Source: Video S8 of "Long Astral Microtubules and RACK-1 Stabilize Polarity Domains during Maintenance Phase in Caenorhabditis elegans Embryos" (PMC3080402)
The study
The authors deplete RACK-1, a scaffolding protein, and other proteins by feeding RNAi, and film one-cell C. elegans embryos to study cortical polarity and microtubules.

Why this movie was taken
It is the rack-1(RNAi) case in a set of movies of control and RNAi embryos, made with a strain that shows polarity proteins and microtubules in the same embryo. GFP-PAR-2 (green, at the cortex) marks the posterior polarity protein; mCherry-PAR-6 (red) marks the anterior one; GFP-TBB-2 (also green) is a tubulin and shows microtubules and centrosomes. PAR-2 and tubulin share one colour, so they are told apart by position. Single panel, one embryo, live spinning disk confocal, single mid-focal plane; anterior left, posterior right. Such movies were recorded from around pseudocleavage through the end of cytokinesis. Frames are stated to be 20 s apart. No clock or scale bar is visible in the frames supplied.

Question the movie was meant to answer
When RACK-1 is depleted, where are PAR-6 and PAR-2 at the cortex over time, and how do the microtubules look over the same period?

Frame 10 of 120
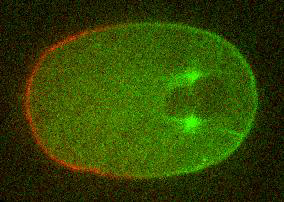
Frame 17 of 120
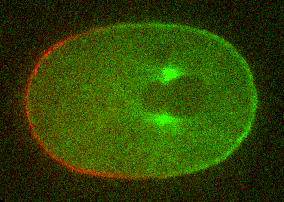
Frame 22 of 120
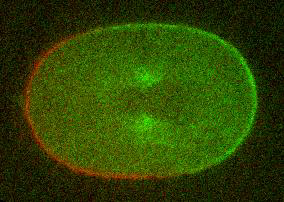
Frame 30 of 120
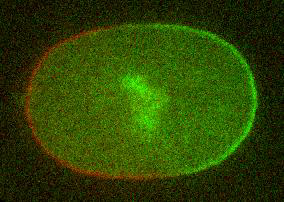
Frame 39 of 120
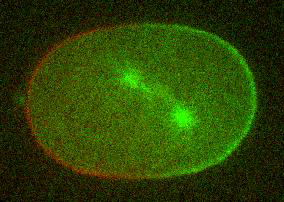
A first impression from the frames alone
PAR boundary slants while the complex is transverse, then levels as the spindle turns. Seen: the boundary goes from nearly level to about 37% of embryo length on the upper side and 70% on the lower, then levels near mid-embryo by frames 39-41, without mixing. Inference: the two domains can shift as coherent fronts, perhaps through uneven cortical flow or a geometric relaxation of the boundary toward the short circumference. The levelling overlaps with spindle turning, so one may help the other, or a roll of the embryo may produce both.

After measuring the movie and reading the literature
Polarity boundary tilts and straightens, as already published
In this one RACK-1-depleted worm embryo the line between front and back polarity proteins tilts by 25 to 30 degrees and straightens again, which the source paper already reports and measures, and the straightening only partly overlaps with the turning of the spindle.

In the one-cell worm embryo the anterior protein PAR-6 and the posterior protein PAR-2 meet along a line that normally runs straight across the cell. The first reader saw this line slant and then level in a RACK-1-depleted embryo, and asked whether spindle turning or a roll was responsible.

First, what could not be tested: no 3D stack, no myosin, no blocked rotation, and a single rack-1 embryo. Cause is therefore open.

The slant is real. The boundary is near straight at frame 10 and tilted +27 degrees for PAR-6 and +30 for PAR-2 at frame 22; PAR-2 sits at 37% of length above and 71% below at frame 25. A second method, three cortical bands and mirrored images agree. At frames 39-41 PAR-2 is level but PAR-6 is still tilted by 12-14 degrees, levelling by about frame 43-46.

In the rise, both domains shift along the cortex with nearly constant PAR-6 width, which supports 'coherent fronts'. In the fall PAR-6 widens, so the return is less tidy.

The spindle link is mixed. Levelling begins near nuclear envelope breakdown, frames 24-25. PAR-2 is level by frame 37, when the microtubule axis has turned only from 10 to 22 degrees; the fast turn follows in frames 37-41. PAR-6, however, has lost only about 40% of its tilt by then and loses the rest with and just after the turn. In the control the boundary tilts, rather than levels, with and after rotation, by 12-17 degrees, and levels during spindle elongation. A rigid roll is unlikely in the rise, because both asters stay in plane at constant separation; a roll of the cortex alone is not excluded.

The source paper already has the finding. It describes the rotated boundary and its return without overlap, shows this embryo in Fig. 4D-F, defines the angle in Fig. 5A, and plots it in Fig. 5C, 5H and Table 1, 16.7 against 4.6 degrees. Figures 1 and 2 show the cortical views and the recovery by furrow initiation. The authors argue from dnc-2(RNAi) that centrosome orientation is not the cause; I could not measure that movie reliably. Long-axis stabilisation by interface shortening exists as theory.

What is left is a time course from one embryo, in which correction starts earlier than the paper's text suggests for PAR-2, and one control embryo that is not fully stable. This is low in novelty.

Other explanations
1) Whole-embryo roll about the long axis. Needed test, a 3D stack, cannot be run. Against it in the rise: both asters stay in plane, 42-48 px apart, frames 7-26, while tilt goes from about 5 to 30 deg; a rigid roll of a fixed 30-deg plane would need about 80 deg. For the fall, aster separation drops 46 to 35 px in frames 24-31, which read as roll would lower 31 deg only to about 25; but spindle assembly changes that distance. A cortex-only roll is not excluded. About 10%.
2) Spindle turning straightens the boundary. For: the last 12-14 deg of PAR-6 tilt vanish in frames 40-46, as the turn ends. Against: PAR-2 is level before the fast turn, and in the control tilting, not levelling, goes with rotation. As main cause about 15%; as a contributor to the end, open. Blocking rotation cannot be tested here; dnc-2 could not be measured reliably.
3) Boundary tilt orients the spindle: in both embryos the pole on the posteriorly displaced side goes posterior (2 of 2). Against: in the control the tilt comes with or after rotation; two embryos agree by chance half the time. About 8%.
4) Bleaching or fit artefact for the tilt itself: below 2%; for the late red lag about 25%.
5) Ordinary wobble: the control also swings, about half as far, so specificity to RACK-1 is not shown by these two movies.

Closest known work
Nearest, opened: PMC3080402, the same embryo, tilt, return and angle measure. Left as new: only the time course.
PMC6985163, opened: theory that minimising PAR interface length stabilises long-axis polarity; same as the 'geometric relaxation' idea, no RACK-1 or spindle.
PMC6803361, opened: rotational cortical flow before ring formation in compressed one-cell embryos; orthogonal to the long axis and later.
PMC11194556, opened: cytokinetic ring rotates the AB cell; other cell, later.
Abstracts only: PMC6417861, PMC4269833. Eight searches found no closer boundary time course in open PMC.

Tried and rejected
My first version said 75% of the levelling precedes the fast turn; that holds for pooled channels and PAR-2 but not for PAR-6 alone (about 40%), so it was narrowed. tbb-2 S10 outline failed because of touching embryos. dnc-2 S12 fits disagree between channels (-11 against -42 at frame 16; +23 pooled against -7 red at frame 51), rejected. zyg-9 S11 early fits disturbed by ingressions. Red sigmoid fits after about frame 55 rejected. The anterior-tip spot brightens without moving but lies on the long axis, so cannot report a roll.

